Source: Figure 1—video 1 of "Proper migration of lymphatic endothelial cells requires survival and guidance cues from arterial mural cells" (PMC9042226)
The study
The authors use transgenic reporter lines and live confocal imaging of the zebrafish embryo trunk to ask whether mural cells (the cells that sit on the outside of blood vessels) and lymphatic endothelial cells have anything to do with each other while the trunk lymphatic network forms.

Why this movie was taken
It is part of the basic description of both cell types in untreated embryos, starting at 2 days post fertilization. Tg(flt1:YFP), magenta, marks arteries, including the arterial intersegmental vessels. Tg(-5.2lyve1b:DsRed2), grey/white, marks veins as well as lymphatic endothelial cells. TgBAC(pdgfrb:GFP), green, is high in mural cells but is also seen in other, non-mural trunk tissue. Single merged panel of confocal stack images. The printed clock, read as h:min:s, runs from 00:00:00 to 12:37:10. A scale bar is drawn without a label; its length is not stated for the movie (the overview in the matching figure uses 100 µm).

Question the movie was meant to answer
Where are the green, grey and magenta cells relative to one another around the intersegmental vessels, and how does this change over time?

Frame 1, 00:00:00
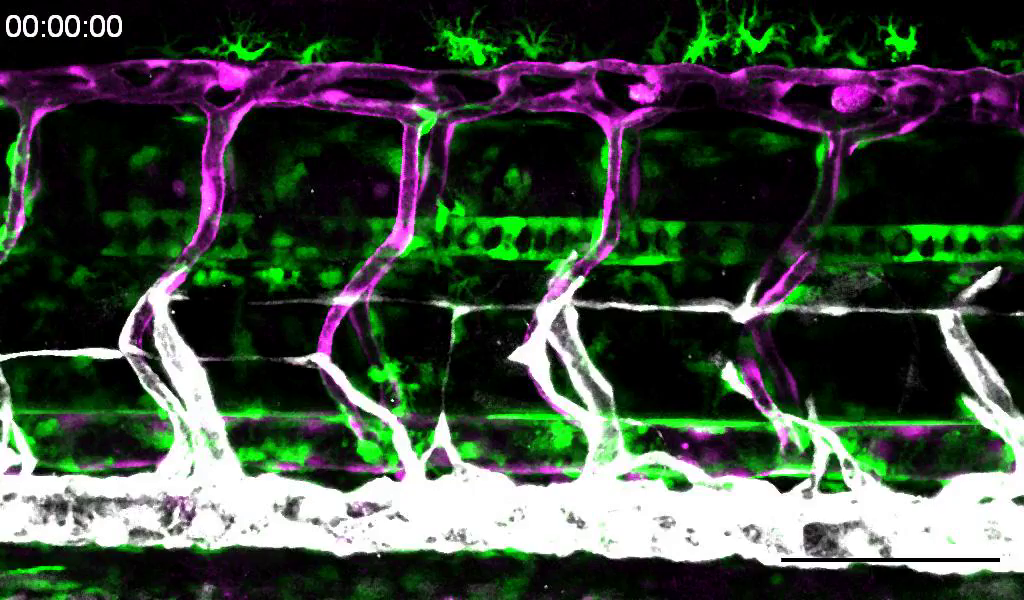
The zebrafish trunk is building its lymphatic network on a blood-vessel scaffold. At this stage the flt1:YFP intersegmental vessels link the dorsal aorta to the dorsal longitudinal vessel, above the lyve1b:DsRed2-bright cardinal vein. From other work, Vegfc drives secondary sprouts from this vein. Some connect to intersegmental arteries and turn them into veins, while others supply lymphatic precursors to the horizontal myoseptum, which later migrate mainly along arteries. Mural cells arise largely from pdgfrb-expressing mesenchyme and are drawn to arteries by endothelial Pdgfb. The movie asks where these populations meet, and in what order.

Secondary sprouting is already well advanced. DsRed2-positive vessels rise from the vein and meet YFP-positive segments near mid-trunk, probably veins being remodelled from arteries. Thin DsRed2-positive strands run along the myoseptum, probably parachordal lymphatic precursors; their two levels may be left and right sides projected together. A fine process also joins one strand to a pointed sprout on the vein. No lymphatic vessel yet runs the full length of an intersegmental artery.

Mural coverage looks sparse: a few compact pdgfrb:GFP cells touch intersegmental vessels, and others cluster around the aorta and the arterial roots. The GFP rows at mid-trunk and above the aorta are probably floor plate and hypochord, so GFP alone does not identify a mural cell.

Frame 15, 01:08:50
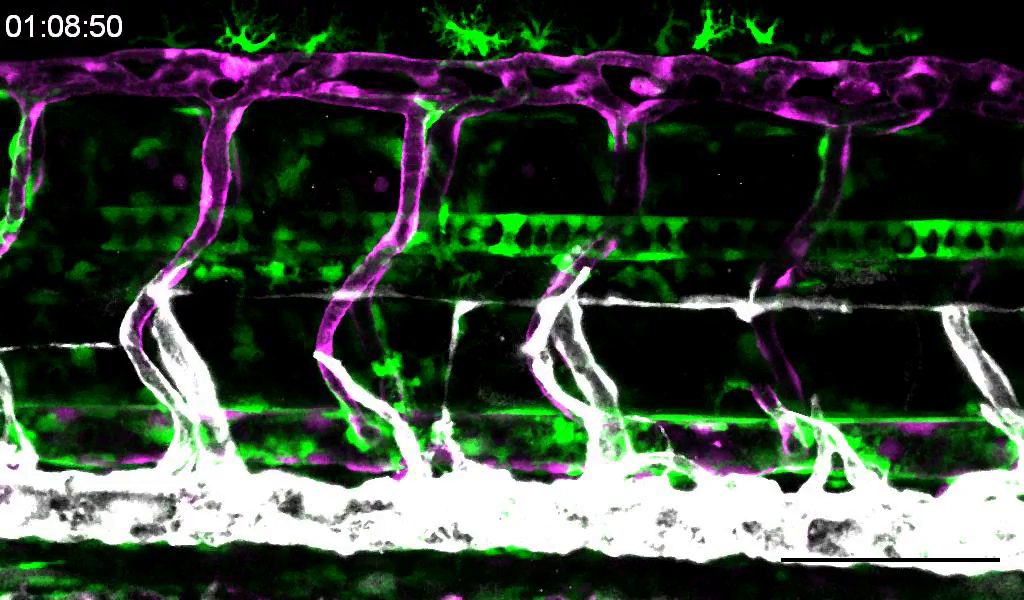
The venous-derived endothelium is remodelling its sprouts faster than it extends them. On the vein, the smooth pointed DsRed2-positive sprout becomes narrower, ragged and covered in knobs by 00:34 and more so by 01:08, while the fine bridge above it thickens where it meets the myoseptal strand. Cytoplasm is probably gathering at the myoseptal end of this bridge, but the knobs could equally be blebs on a base that is starting to break up; no cell body is seen to cross. Nearby, a sideways spike on one venous sprout shortens. A low arch next to the vein thins, and a fine process that already hung from the neighbouring venous sprout grows down to meet it, as expected of exploratory endothelial protrusions.

The compact pdgfrb:GFP cells against the upper intersegmental vessels stay in place, so mural positions look stable over this hour. Lymphatic strands remain at the myoseptum.

One artery appears to lose its upper half, but its opposite-side partner remains and other nearby signals fade with it, so drift out of the stack is likelier than pruning. The gap in the lower strand could also be drift or retraction.

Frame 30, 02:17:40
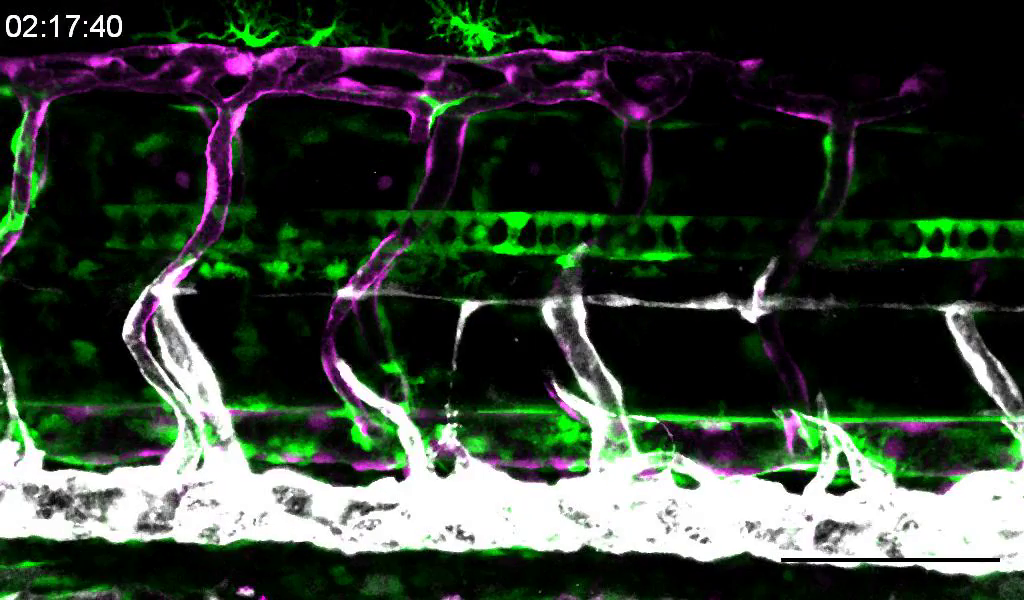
Lymphatic precursors at the myoseptum are starting to send protrusions dorsally, and at least one seems to follow an artery. Where the DsRed2-positive strand crosses a faint YFP-positive segment, its short upward spike grows into a thicker process aligned with that vessel, gaining roughly a quarter in height, nearly all of it after 01:43. Arterial cues such as Cxcl12, reported to control lymphatic migration away from the myoseptum (PMC11457512), may be acting here, although no cell body has yet moved up. DsRed2-positive endothelium on the segment near the other end of the field is unchanged, which suits venous lining rather than a second climbing precursor.

The bridge to the vein keeps its tapered myoseptal end, while its lower part thins to a dotted line and the knobbed base on the vein breaks into separate DsRed2-positive fragments, some lying to the side of the tether. The precursor is probably detaching from the vein, shedding pieces of its trailing end; death of a cell at the base would look similar.

Compact pdgfrb:GFP cells stay at the upper arterial fork and along upper segments; none visibly moves toward the lymphatic processes.

One artery and its DsRed2-positive neighbours end abruptly as opposite-side vessels appear, and the lower strand disappears too, supporting drift over pruning or retraction.

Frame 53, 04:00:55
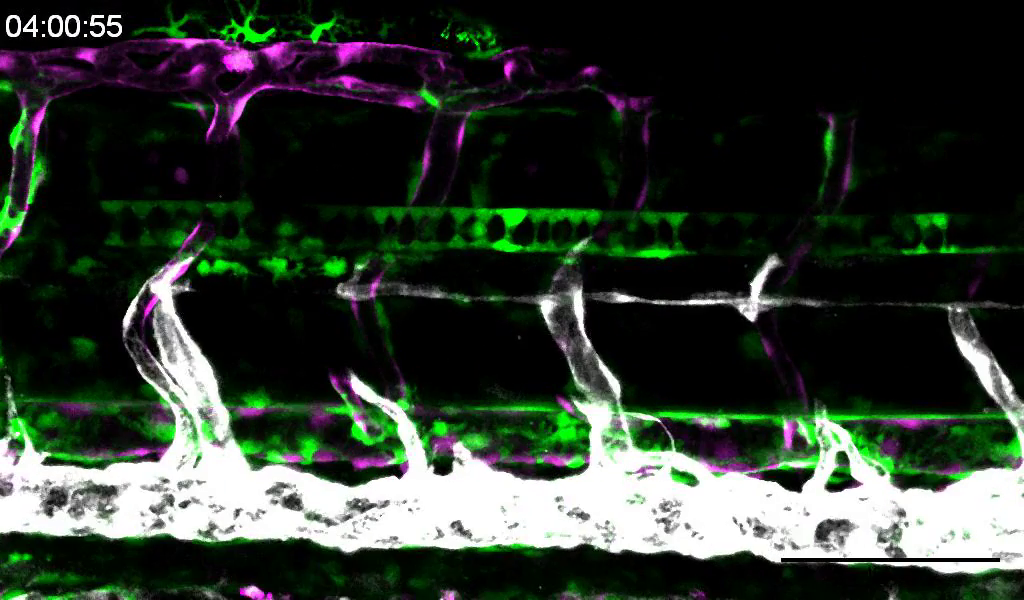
The lymphatic precursor that bridged vein and myoseptum has now let go of the vein and joined the myoseptal strand. Its beaded DsRed2-positive tail is reduced to a short remnant below the strand by about 02:52 and is gone by 03:26, while its tapered body flattens into the strand. Only a small stub remains on the vein. The strand stays in view and thickens from this point to the neighbouring YFP-positive segment, so tail retraction and cell movement along the myoseptum explain this better than drift.

At that segment, the strand ends bluntly and sends a short, faint process dorsally beside the vessel, probably a first attempt to turn onto it. The earlier dorsal process farther along stays against its segment but barely lengthens, so turning is slow.

The pdgfrb:GFP cells along upper segments hold their positions. The intersegmental vessel gap opening dorsally, and dorsal vessel loss elsewhere, still fit drift better than pruning.

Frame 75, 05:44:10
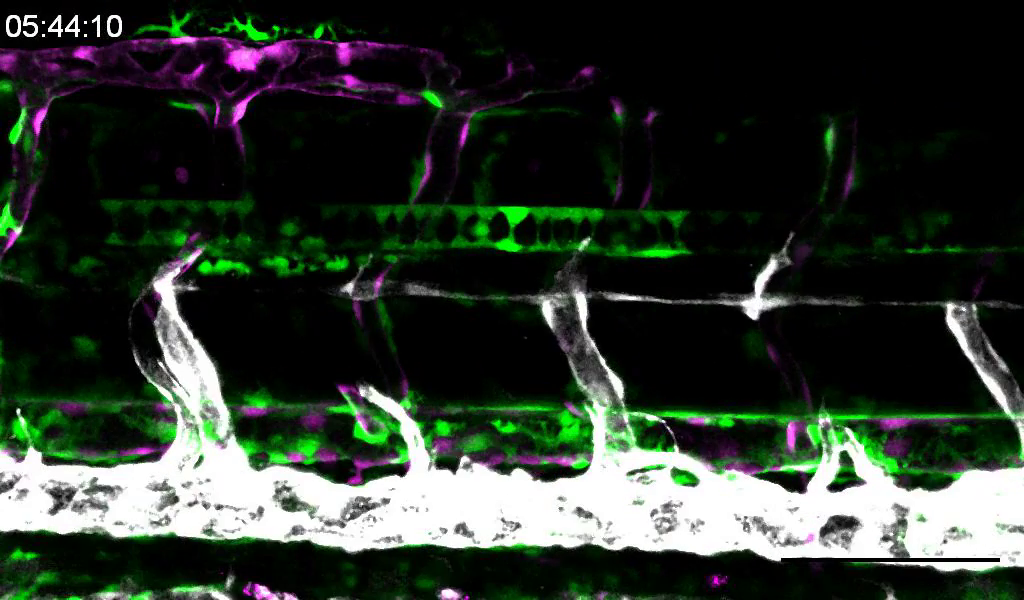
The lymphatic precursor that turned earliest is now sending out a leading tip along the artery. For over an hour its DsRed2-positive process held a blunt end beside the faint YFP-positive segment. By 05:44 that end has widened, put out a short side spike and extended a thin dorsal filopodium-like tip past its old limit. This stall followed by probing suggests a cell sampling local cues before advancing, with Cxcl12 from the artery a plausible but untested guide. The base stays joined to the myoseptal strand, so this is protrusion rather than departure.

At the strand's blunt end, the second precursor's short process is also sharper and still hugs its segment. The stub left on the vein shrinks, which fits completed detachment.

pdgfrb:GFP cells along the upper segments stay put. One lies farther up the artery that the leading tip is following, but a clear gap separates them, so no contact is visible yet. Fading of the outer venous sprout may be drift.

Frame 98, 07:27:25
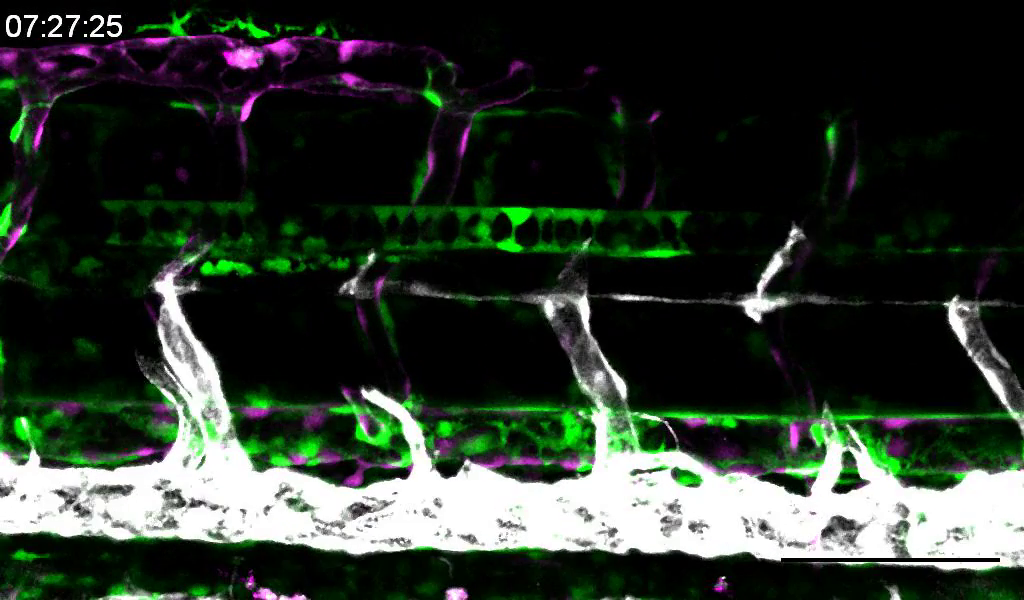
The earliest-turning lymphatic precursor is now consolidating its probe into a sturdier leading process along the artery. The thin DsRed2-positive tip seen at 05:44 thickens by 06:18, and the front pushes slightly farther dorsally by 06:53, ending broad with small spikes. Cytoplasm has probably flowed in behind a tip that found a permissive path. The base is still anchored in the myoseptal strand, so the cell is stretching along the vessel rather than leaving.

At the strand's blunt end, the second precursor's dorsal process thickens without lengthening much, again hugging its artery. Faint, elongated pdgfrb:GFP signal lines that artery just below the crossing, probably a mural cell that was already there. The GFP cell farther up the first artery stays put, so the approaching tip narrows the gap without visible contact.

The outer venous sprout loses its upper half, leaving a frayed end. Drift remains likelier than regression, since other vessels have been cut off the same way.

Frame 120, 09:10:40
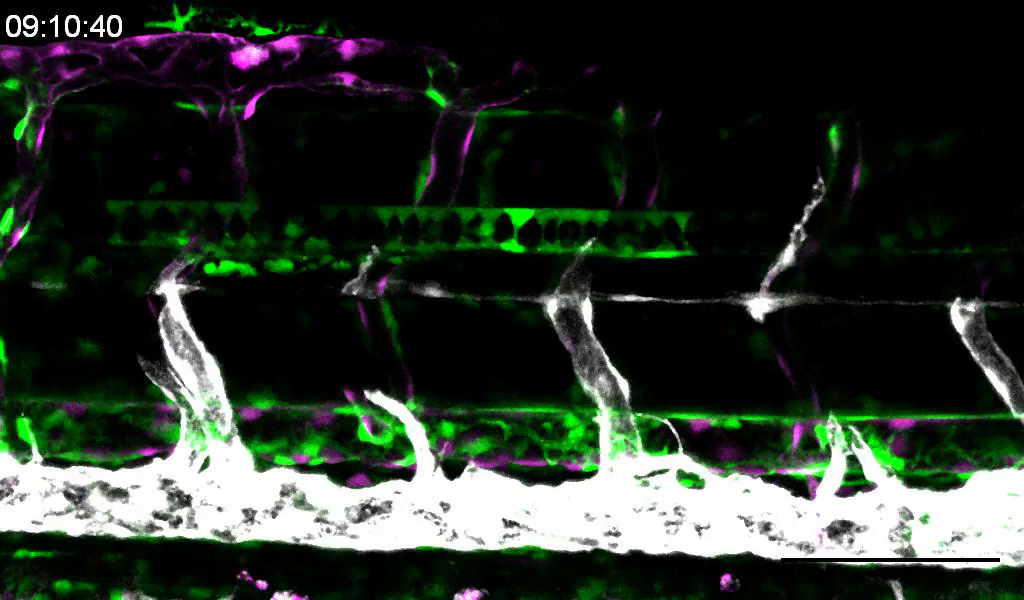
The earliest-turning lymphatic precursor has switched from consolidating to rapid extension along its artery. Its blunt DsRed2-positive front sharpens into a thin tip by 08:01 and shoots out as a long, beaded process by 08:36, when it reaches about two-thirds farther above the myoseptum than at 07:27. By 09:10 the front has hardly risen further, while the cytoplasm behind the beaded tip has thickened. This fits a cycle of filopodial advance followed by cytoplasmic filling, while the base remains tied to the strand.

The tip has now arrived beside the faint lower extension of the pdgfrb:GFP cell, just below its compact body. That cell has held its place, so the lymphatic cell approached a mural cell already on the artery. True contact, or any signal between them, cannot be judged from this projection; arterial guidance alone could bring them together.

At the second artery, the precursor's dorsal process stays short and slender, and elongated GFP signal persists below the crossing. The adjoining strand develops a local swelling, perhaps redistributed cytoplasm or a cell body shifting along the myoseptum.

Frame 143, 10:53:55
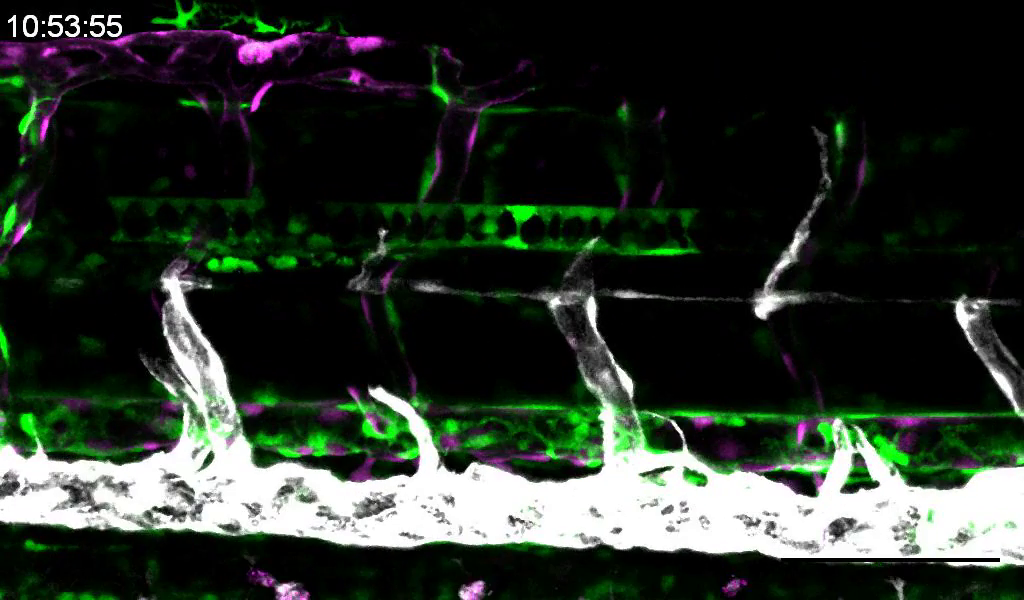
The leading lymphatic precursor has now drawn level with the compact body of the mural cell on its artery rather than stopping below it. The DsRed2-positive tip advances modestly by 09:45, jumps dorsally by 10:19, then largely holds its height, ending narrow and hooked away from the mural cell by 10:53. The trailing process becomes smoother and less beaded, probably as cytoplasm fills in, while its base stays tied to the myoseptal strand.

The mural cell barely moves, so it was there before the lymphatic process arrived. Lower down, where the process bends, its signal lies against the mural cell's faint lower extension with no gap that can be resolved; beside the compact body a dark gap separates them and widens toward the hooked tip. This is close apposition, not proven contact, and the tip is not simply tracking the mural cell's surface. The two could share an arterial cue, or the mural cell could itself supply guidance; position alone cannot separate these.

At the second artery, the other precursor's front forks into two short branches at 09:45, then puts up one thin, knobbed tip by 10:19 and keeps it, a probing step like the first cell's earlier one. The swelling in the adjoining strand flattens, which fits shifting cytoplasm. Venous sprouts hardly change.

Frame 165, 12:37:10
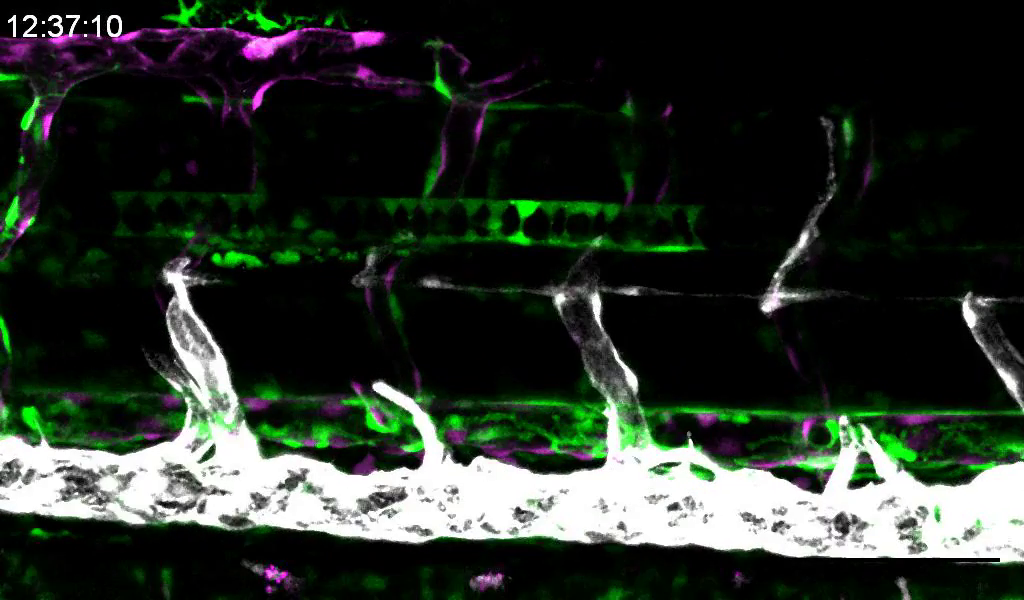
The leading lymphatic precursor has slowed into another consolidation phase. Its narrow DsRed2-positive tip makes a small gain by 11:28, to about the top of the compact pdgfrb:GFP body, then holds that height with its end still hooked away and its base anchored in the myoseptal strand. The mural cell stays put. The process still lies against the mural cell's faint lower extension and is separated from the compact body by a dark gap, so close apposition is sustained but contact is unproven.

The second precursor's dorsal probe does not persist: its knobbed tip thins to a faint filament by 11:28 and is gone by 12:02, while the stump below it is short, thick and bright. This fits a protrusion drawn back into its base, though nearby dimming makes some drift possible. The swelling in the adjoining strand becomes compact again. Beside the vein, the fine DsRed2-positive loop breaks by 11:28 and shrinks to a nub, probably an exploratory branch retracting. A clearer oval interior in one venous segment could be its lumen opening or a shifted optical section.

Across the movie, at this artery, the mural cell is in place first and the lymphatic process climbs to it later. That order is compatible with mural guidance, but shared arterial cues remain an equally open explanation.

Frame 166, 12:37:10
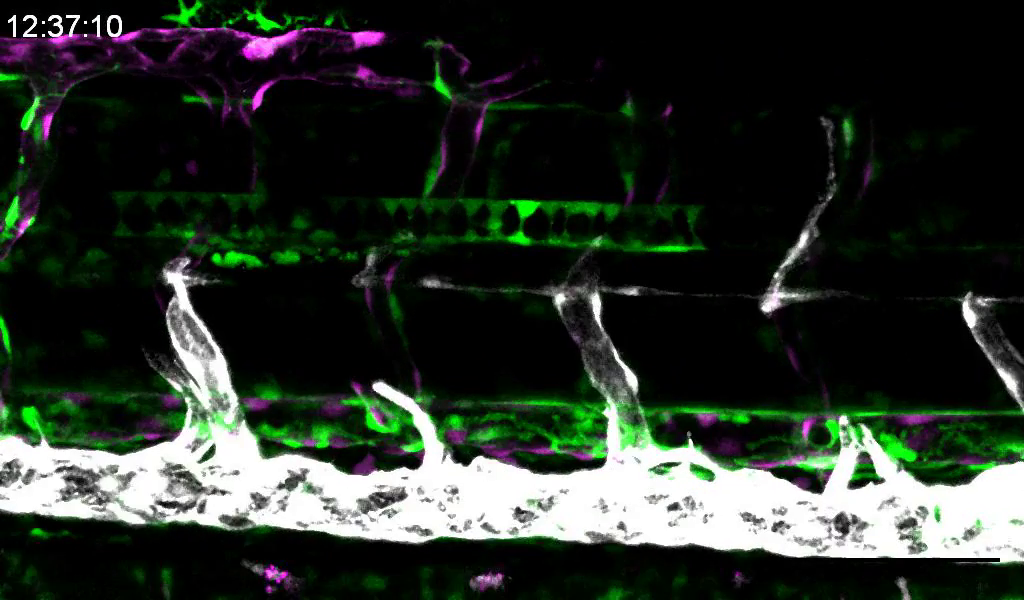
The embryo has not advanced in time here: the clock still reads 12:37:10 and every vessel and cell is unchanged. This is a held final frame, so it cannot count as extra evidence that the lymphatic process has paused or that its position beside the mural cell is stable.

The end state does answer the spatial question for one artery. The DsRed2-positive lymphatic process rises from its base at the myoseptum, runs against the faint lower extension of the pdgfrb:GFP mural cell, and ends beside that cell's compact body. Faint flt1:YFP signal runs parallel on the far side of a dark strip, as expected of the artery's opposite wall across its lumen. The mural cell therefore appears to line the wall nearer the lymphatic cell, with the lymphatic cell outside it, but true depth and contact are unresolved. Testing whether the mural cell guides the lymphatic cell would require removing mural cells.

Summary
In the zebrafish trunk, the cardinal vein supplies endothelium that remodels some intersegmental vessels into veins and seeds lymphatic precursors at the myoseptum. At 00:00, DsRed2-positive strands already lie there, and pdgfrb:GFP cells already sit on upper intersegmental vessels. One precursor is still tethered to the vein. The tether's base becomes knobbed and breaks into fragments by 02:17, its tail is gone by 03:26, and its myoseptal end joins the strand.

Another precursor has a short dorsal spike at an artery from the start. The spike lengthens between 01:43 and 02:52, stalls until 05:09, probes with a thin tip at 05:44 and thickens by 07:27. It then extends in two fast steps, 08:01 to 08:36 and 09:45 to 10:19. Its tip ends beside a mural cell that has barely moved, while its base stays in the strand. A precursor at a second artery makes a shorter probe at 10:19 that fades by 11:28 and is gone by 12:02. Arterial cues such as Cxcl12, known from other work (PMC11457512), could guide this climb. Much of the vessel loss dorsally and among the outer sprouts is probably drift out of the stack.

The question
The movie answers partly. The 00:00:00 and 02:17:40 frames show compact pdgfrb:GFP cells on upper intersegmental vessels, DsRed2-positive lymphatic strands at the myoseptum, and flt1:YFP arteries crossing between these levels. At one artery, the lymphatic process is rising at 07:27:25 and lies beside the mural cell at 10:53:55 and 12:37:10, with the artery's opposite wall faint on the far side. The mural cell was therefore there first, and the lymphatic cell came to it. The process lies against the mural cell's faint lower extension but is separated from its compact body by a dark gap, and its tip hooks away; with depth unresolved, contact is unproven. This is one clear case; drift hides others, and guidance by the mural cell is untested. In single companion recordings from the same study, a precursor labelled as interacting with mural cells climbs to the top of the trunk in about 12.5 hours, while one labelled as not interacting stalls for hours and takes about 19 hours. Mural cells may therefore help without being strictly needed.

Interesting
1. The leading precursor advances in bursts, stalling, probing and thickening before each fast extension. This could mean that it reads local cues at successive points on the artery. I am fairly sure of the rhythm, within the 34-minute sampling, but not its cause. Faster imaging with an F-actin reporter in lymphatic cells, with and without Cxcl12 signalling, would test it.

2. The detaching precursor keeps a long tether to the vein, whose base blebs and fragments before the tail disappears. The tether may break under tension, be actively retracted while shedding pieces, or end in a dying cell. I am confident it disappears but unsure how. Laser cutting of tethers, myosin inhibition and a cell-death reporter would separate these.

3. Compact GFP cells line upper arterial segments, but the shafts of strongly DsRed2-positive venous segments show few. Venous identity may discourage mural attachment, or mural cells may favour arterial Pdgfb. I am moderately sure, given drift. Counting GFP cells through full-depth stacks, and after blocking venous conversion, would test it.

